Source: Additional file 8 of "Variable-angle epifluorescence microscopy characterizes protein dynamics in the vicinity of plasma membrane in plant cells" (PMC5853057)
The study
The authors test variable-angle epifluorescence microscopy (VAEM), in which a laser enters at a sub-critical angle and lights a thin layer near the coverslip, for following organelles, endocytic proteins, the cytoskeleton and membrane proteins in intact Arabidopsis thaliana seedlings.

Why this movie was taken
It is one of the single-label cytoskeleton recordings. According to the caption and text it shows microtubules in hypocotyl epidermal cells of a 35S:mCherry-TUA5 seedling (alpha-tubulin 5 fused to mCherry), with no treatment mentioned. Single greyscale panel; brighter means more fluorescent label. Seedlings were 4 to 5 days old, imaged with a 100x oil TIRF objective. The text gives a temporal resolution of 200 ms; there is no printed clock or scale bar. The frames carry no label, and a companion file (Additional file 7) shows actin filaments marked with GFP-fABD2, so the marker is taken from the caption and file number only.

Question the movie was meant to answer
How are the filaments arranged near the cell surface, and what, if anything, changes in them over the recording?

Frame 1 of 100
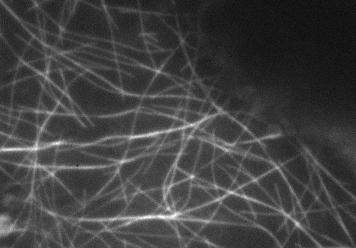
The epidermal cell holds its cortical microtubules as an open net in the thin layer of cytoplasm beneath the plasma membrane. Each is a polymer of alpha/beta-tubulin, and mCherry-TUA5 marks it by incorporating into the lattice. In plant cells generally, these microtubules are anchored to the membrane, start from dispersed nucleation sites, grow and shrink mainly at their plus ends, and turn over at the minus ends. Shallow encounters tend to produce bundles, while steep ones end in crossover or collapse, and severing at crossovers helps align the array. The array guides cellulose synthase, and so the direction of cell expansion.

Here the array is only partly aligned: the heaviest strands run roughly parallel, and well over half of the filament length lies within about 30 degrees of them, but many thinner filaments cross at steeper angles. The brighter, gently bending strands are probably bundles of several microtubules, since they split into fainter strands, whereas the thin ones may be single. Several filaments end within the layer, which could be true tips or places where they leave the illuminated depth. The net stops at an oblique margin, probably where the cell surface curves away. Sharp bends and thick cables could also suit actin, so the tubulin identity rests on the caption. Later frames will test whether ends grow or shrink and bundles shift; at 200 ms per frame, 100 frames span only about 20 s.

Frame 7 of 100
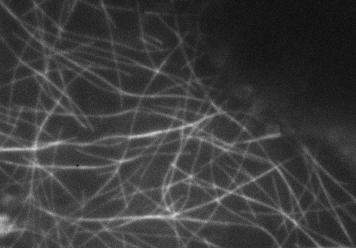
The cell keeps its heavy bundles in place but already loses polymer from some of them, while thin filaments extend at their ends. The lower bundle gives up about a quarter of its contrast near its junction with the curved strands, although the central bundle stays as bright, so general bleaching does not explain it; probably one or more of its microtubules has shortened. Late in the interval, the faint continuation of the second bundle toward the central bundle starts to shorten as well.

Against this loss, a faint filament just below the central bundle lengthens slightly, the end of a central oblique filament emerges at the curved strand it meets, and a few other free tips advance. Subunits are probably adding at those ends. A long, faint filament near the cell's margin now has a gap, from shrinkage, severing or a segment leaving the illuminated layer.

With no scale bar, rates are uncertain, but this much change in 1.2 s looks fast for plant microtubules, which typically grow by several micrometres per minute, so the real frame interval may be longer. Actin is a weaker alternative: in the companion actin recording the kinked cables sway and reshape sideways within tens of frames, whereas these filaments change mainly at their ends.

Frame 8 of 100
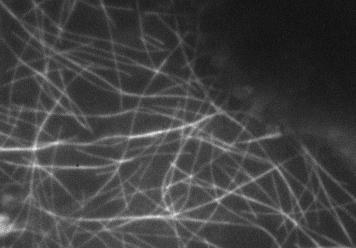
The microtubule network keeps its layout over a single frame, and the clearest change is a continuing loss. The faint continuation of the second bundle, which reaches from its junction toward the central bundle, is shortening back toward that junction by several filament widths across neighbouring frames. A moving end suits rapid depolymerisation, in which a microtubule that loses its stabilising GTP-tubulin cap sheds tubulin from its tip; simple departure from the illuminated layer would be less likely to sweep along the filament in this way.

Left of centre, the free end of the oblique pair swings slightly sideways as it extends, so that end is probably not yet firmly held at the membrane. A thin filament near the tapering margin may reach a little farther beyond the bundle it had crossed, while the faint filament below the central bundle ends at almost the same point. Tips here gain well under one filament width per frame, so one interval cannot show whether such an end is growing or paused. No heavy bundle visibly slides.

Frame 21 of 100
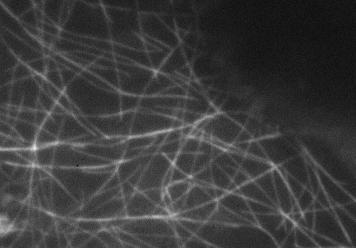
Several microtubules are growing at their tips while the bundles lose members. In the second bundle, one strand shortens along the bundle toward the vertical strand, its end travelling roughly 2.5 to 3 µm (taking filament width as 0.3 µm) while the rest stays in place. This is probably depolymerisation after catastrophe, since the end sweeps rather than the whole strand fading together. The left part of the central bundle dims too.

Meanwhile, the oblique pair left of centre lengthens until its leading tip reaches the central bundle, where it seems to bend into line with it; this may be early shallow-angle bundling, or a tip held up at a crossing. Nearer the array's centre, the oblique filament crosses the curved strand and advances steadily beyond it, leaving a free projection, so this meeting ends in crossover.

The faint filament under the central bundle is clearly longer. Loss is also plain in the small loop, whose descending side thins and breaks up, by shortening, severing or leaving the illuminated layer. Steady extension along fixed tracks, without bundle sliding, favours microtubules. An advance of about 1 µm in 2.6 s would be too fast for them, however, so the frame interval is probably longer than 200 ms.

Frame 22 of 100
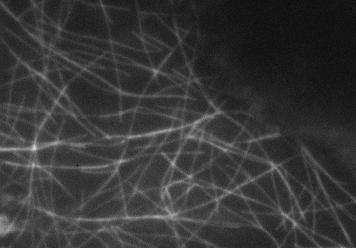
The array keeps its framework, with growth and loss at separate microtubule ends. Left of centre, the thin filament slanting down from the junction on the second large bundle has lost its far end. It nearly reached its oblique neighbour one frame ago and now stops clearly short, while the rest stays in place. Loss from the tip inward suits rapid depolymerisation after the GTP-tubulin cap is lost, though the end could also have left the illuminated layer. In the second bundle itself, the strand that has been shortening toward the vertical strand is still losing its end, so the bundle thins further just past that junction.

Near the tapering margin, the tip that crossed the curved bundle ends at almost the same point, as expected when a tip gains only a fraction of its own width per frame. The bright stub beside it also ends at the same point.

If a filament's blurred width is roughly 0.3 µm, the lost piece of the slanting filament is about 1 µm. Shedding that in 200 ms would far exceed reported plus-end shrinkage of about 19 µm per minute in Arabidopsis petiole cells [PMC5443160], which again suggests a longer frame interval.

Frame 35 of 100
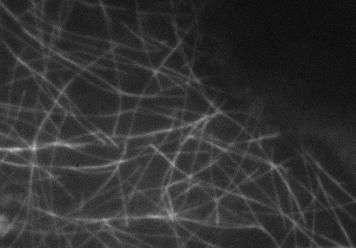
Several microtubules polymerise steadily at free ends over this interval, and most cross the filaments they meet, while the bundles go on losing members. In the central bundle, one strand shortens along its length toward the marginal junction, its end sweeping about 3.5 µm (taking filament width as 0.3 µm) in under ten frames, about five times the pace of the growing tips. The second bundle's shrinking strand meanwhile clears the stretch just past the vertical strand, leaving a gap there. Slow growth with fast shrinkage is what dynamic instability produces.

Near the array's centre, the short oblique filament extends in successive frames while its crossings stay put, so it is adding tubulin at its tip, probably the plus end, rather than sliding. Above it, a descending tip grows until it meets the central bundle. Another tip lengthens downward from a short stub near the lower bundle. The oblique pair now projects beyond the central bundle, so its apparent alignment was brief.

The diagonal strand rising from the lower bundle toward the margin fades along much of its length, perhaps by losing one microtubule from a bundle. The oblique tip gained roughly 1.3 µm. At typical plant growth rates of several micrometres per minute, that needs well over 200 ms per frame.

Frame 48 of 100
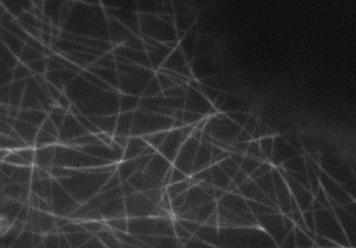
The array loses several microtubules by rapid shortening in this interval while other tips keep growing. The faint horizontal filament that crosses below the central bundle, which had reached its greatest length, turns to loss early and retreats by about 5 µm (taking filament width as 0.3 µm) within roughly ten frames, as a catastrophe would produce. The curved strand above the second bundle also recedes from its upper part toward the vertical junction, and a faint neighbour between the bundles shortens from its lower end. In each case the end sweeps along a fixed track, which suits depolymerisation better than drift out of the layer. The lower bundle dims further near its junction.

The second bundle has a clear gap just past its junction with the vertical strand. The end facing the gap does not draw back: a brighter strand grows along the faint one toward the gap, reaches its end and stops there.

Growth continues elsewhere. The oblique filament near the centre extends until it meets the central bundle; whether it crosses, joins or stalls remains open. The strand crossing its lower end lengthens toward the margin. Because neighbours gain and lose tubulin at the same time, focal drift or bleaching alone is unlikely to explain these changes.

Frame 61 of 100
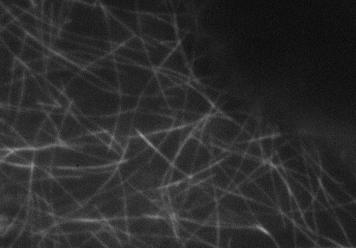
The cell is refilling the gap in the second large bundle: the end facing the gap, after standing still, now extends toward the vertical strand as a thin, faint tip, at about the same pace as other growing tips. A plus end that resumes growth after a pause, or another microtubule growing along the same path, would fit. Beyond the junction at the bundle's other end, the faint continuation toward the central bundle shortens back and is lost, yet the junction stays put, so sliding of the whole bundle is less likely.

The central oblique filament now clearly projects past the central bundle, settling that encounter as a crossover. Other tips advance too: the faint filament under the refilling bundle lengthens steadily, and the downward stub near the lower bundle grows. Meanwhile, the strand reaching toward the upper margin shortens back to its crossing, mostly late in the interval, as catastrophe would produce, though leaving the illuminated layer remains possible.

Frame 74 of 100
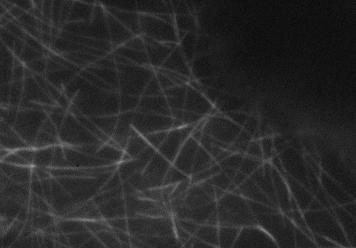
Two microtubules undergo rapid shortening in this interval while their neighbours keep growing. Near the margin, the thin filament that had crossed the curved bundle loses nearly its whole length, about 6 µm (taking filament width as 0.3 µm), in some ten to fifteen frames. The strand that crosses the lower end of the central oblique filament goes faster still: its outer end disappears first, the loss runs inward through the crossing within a few frames, and the piece on the inner side keeps a fairly stable new end. Catastrophe at the outer tip, halted just past the crossing, fits this order better than a cut beside the crossing, although detachment from the illuminated layer could speed it.

The oblique filament's upper tip keeps advancing while its lower end stays put, again fitting polymerisation rather than sliding. The faint filament under the second bundle also lengthens, and the gap in that bundle is now largely filled. A thin filament below the lower bundle extends up to meet it. In the open area between the bundles, two short segments stand out. One is the stub of the faint filament that shrank there earlier and is growing again at its lower end, which looks like rescue; the origin of the other, which lengthens at its tip, is unclear.

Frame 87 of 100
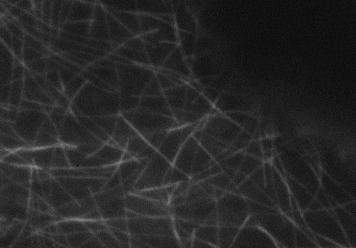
The array keeps exchanging polymer end by end, and the short segment between the bundles goes on regrowing. It lengthens at its lower end along the line its filament had vacated, while its upper end stays put, so it looks like a rescued microtubule rather than a new nucleation or a filament drifting into the layer.

The central oblique filament adds about 1.1 µm at its upper tip (taking blurred width as 0.3 µm), close to its earlier gain over the same number of frames, as sustained plus-end growth would produce. In the upper array, a long strand extends past its former junction, and a steep filament grows up toward the lower bundle.

Nearby, the strand reaching from the marginal junction toward the oblique filament, the remnant of the central bundle, shortens, most abruptly late in the interval, which suggests catastrophe. The curved strand descending from the second bundle's junction also retracts. Late in the interval the refilled end of the second bundle begins to shrink back from the vertical strand, so its gap starts to reopen. Part of the lower bundle fades, by depolymerisation or leaving the illuminated layer.

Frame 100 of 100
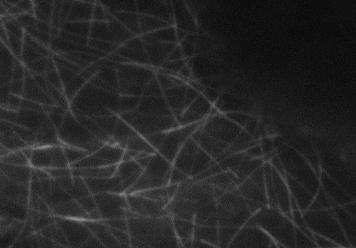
The array ends the recording still exchanging polymer end by end, with growth now more conspicuous than loss. In the upper array, the long strand lengthens steadily to meet a marginal filament. On the left, the second bundle's end first continues to shrink back from the vertical strand, reopening the gap, and then turns and grows across it again, as a rescued microtubule or a second one on the same path would. A steep tip crosses the lower strand and then a faint parallel filament, both without visible pausing. Near the margin and lower edge, other tips extend, as expected for tubulin addition at plus ends.

One bright strand below the central bundle grows downward late in the interval and curves into line with a faint filament. This could be early bundling, but an earlier apparent alignment did not last. Meanwhile, a long strand slanting toward the margin fades, by depolymerisation or leaving the illuminated layer.

Overall, the network stays multidirectional while its members turn over, and its initial bias toward the direction of the heavy bundles has weakened as those bundles broke up. Most resolved encounters ended in crossover. Growth along largely stationary tracks supports microtubules, though timing remains uncalibrated and the movie alone cannot confirm the marker.

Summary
Cortical microtubules form a membrane-associated net that remodels mainly by tubulin gain and loss at individual ends. Nominal times assume 200 ms per frame, which is probably too short. At frame 1 (0 s), the hypocotyl cell holds a partly aligned array: several long, bright strands, probably bundles, run roughly parallel, and many thinner filaments cross them. By frame 21 (about 4 s), thin tips have lengthened and met other filaments, while the lower, second and central bundles have already begun to lose members.

Growth and loss then occur side by side. A central oblique filament lengthens steadily and crosses the central bundle. That bundle is lost in steps from about frame 17 to frame 87, several of them as ends sweeping along it. The second bundle opens a gap by about frame 28, refills it between frames 53 and 79, loses it again around frames 85 to 91 and regrows by frame 100 (about 20 s). By then the oblique filament is far longer, new tips have crossed their neighbours, and the central and lower bundles survive only in pieces. The array stays a crossing net even though many members have been replaced. Most followed losses move inward from an end, as tip catastrophe would produce; katanin severing was not seen directly.

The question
The movie answers this partly. Arrangement is clear: the filaments form an open, frequently crossing net, biased at first along the heavy bundles. About 60% of the filament signal lies within 30 degrees of their direction at the start and about 43% at the end (33% would be random). Change is also clear: frames 21, 35, 74 and 100 show one oblique filament lengthening at its upper tip while its crossing with the curved strand stays nearly fixed. This favours end-based turnover over bulk sliding. Exit from the illuminated layer and bleaching remain possible for some fading strands. True rates, filament polarity and severing events are unresolved. The marker's identity rests on the caption, but stationary tracks with growing and shrinking ends suit microtubules and differ from the companion actin recording, whose cables sway and reshape within tens of frames.

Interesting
1. Growth is slow and even, loss is fast. The central oblique filament gained roughly 8 µm (taking blurred width as 0.3 µm) with no visible retraction, and other tips grew at a similar pace, near 0.08 µm per frame; many shrinking ends moved about three to six times faster. In Arabidopsis petiole cells, plus ends grow at about 7.4 and shrink at about 18.7 µm per minute [PMC5443160]. Matching that growth would need roughly 0.7 s per frame, so the recording probably spans a minute or more. The asymmetry is fairly certain, the absolute rates are not. EB1 co-imaging with calibrated time and scale would test this.

2. The brightest bundles break up while thin filaments grow, and a left piece of the lower bundle becomes brighter, so uniform bleaching is insufficient. Several losses sweep along a bundle, which favours shrinkage of single members, perhaps encouraged by light, and could redistribute tubulin. At least two ends later regrow along the same track, as rescue would produce. I am fairly sure of the loss but unsure of its trigger. Katanin mutants, varied laser dose and deeper optical sections would help.

3. Most resolved encounters ended in crossover, including one that first looked like bundling. In Arabidopsis cotyledon and leaf cells, crossovers also far outnumber encounter-induced catastrophes, bundling excluded [PMC4715342]. Steep angles or weak crosslinking could keep the array multidirectional. Confidence is low to moderate, because few encounters were followed. Scoring outcomes by angle in wild-type and *map65* mutant cells would test this.

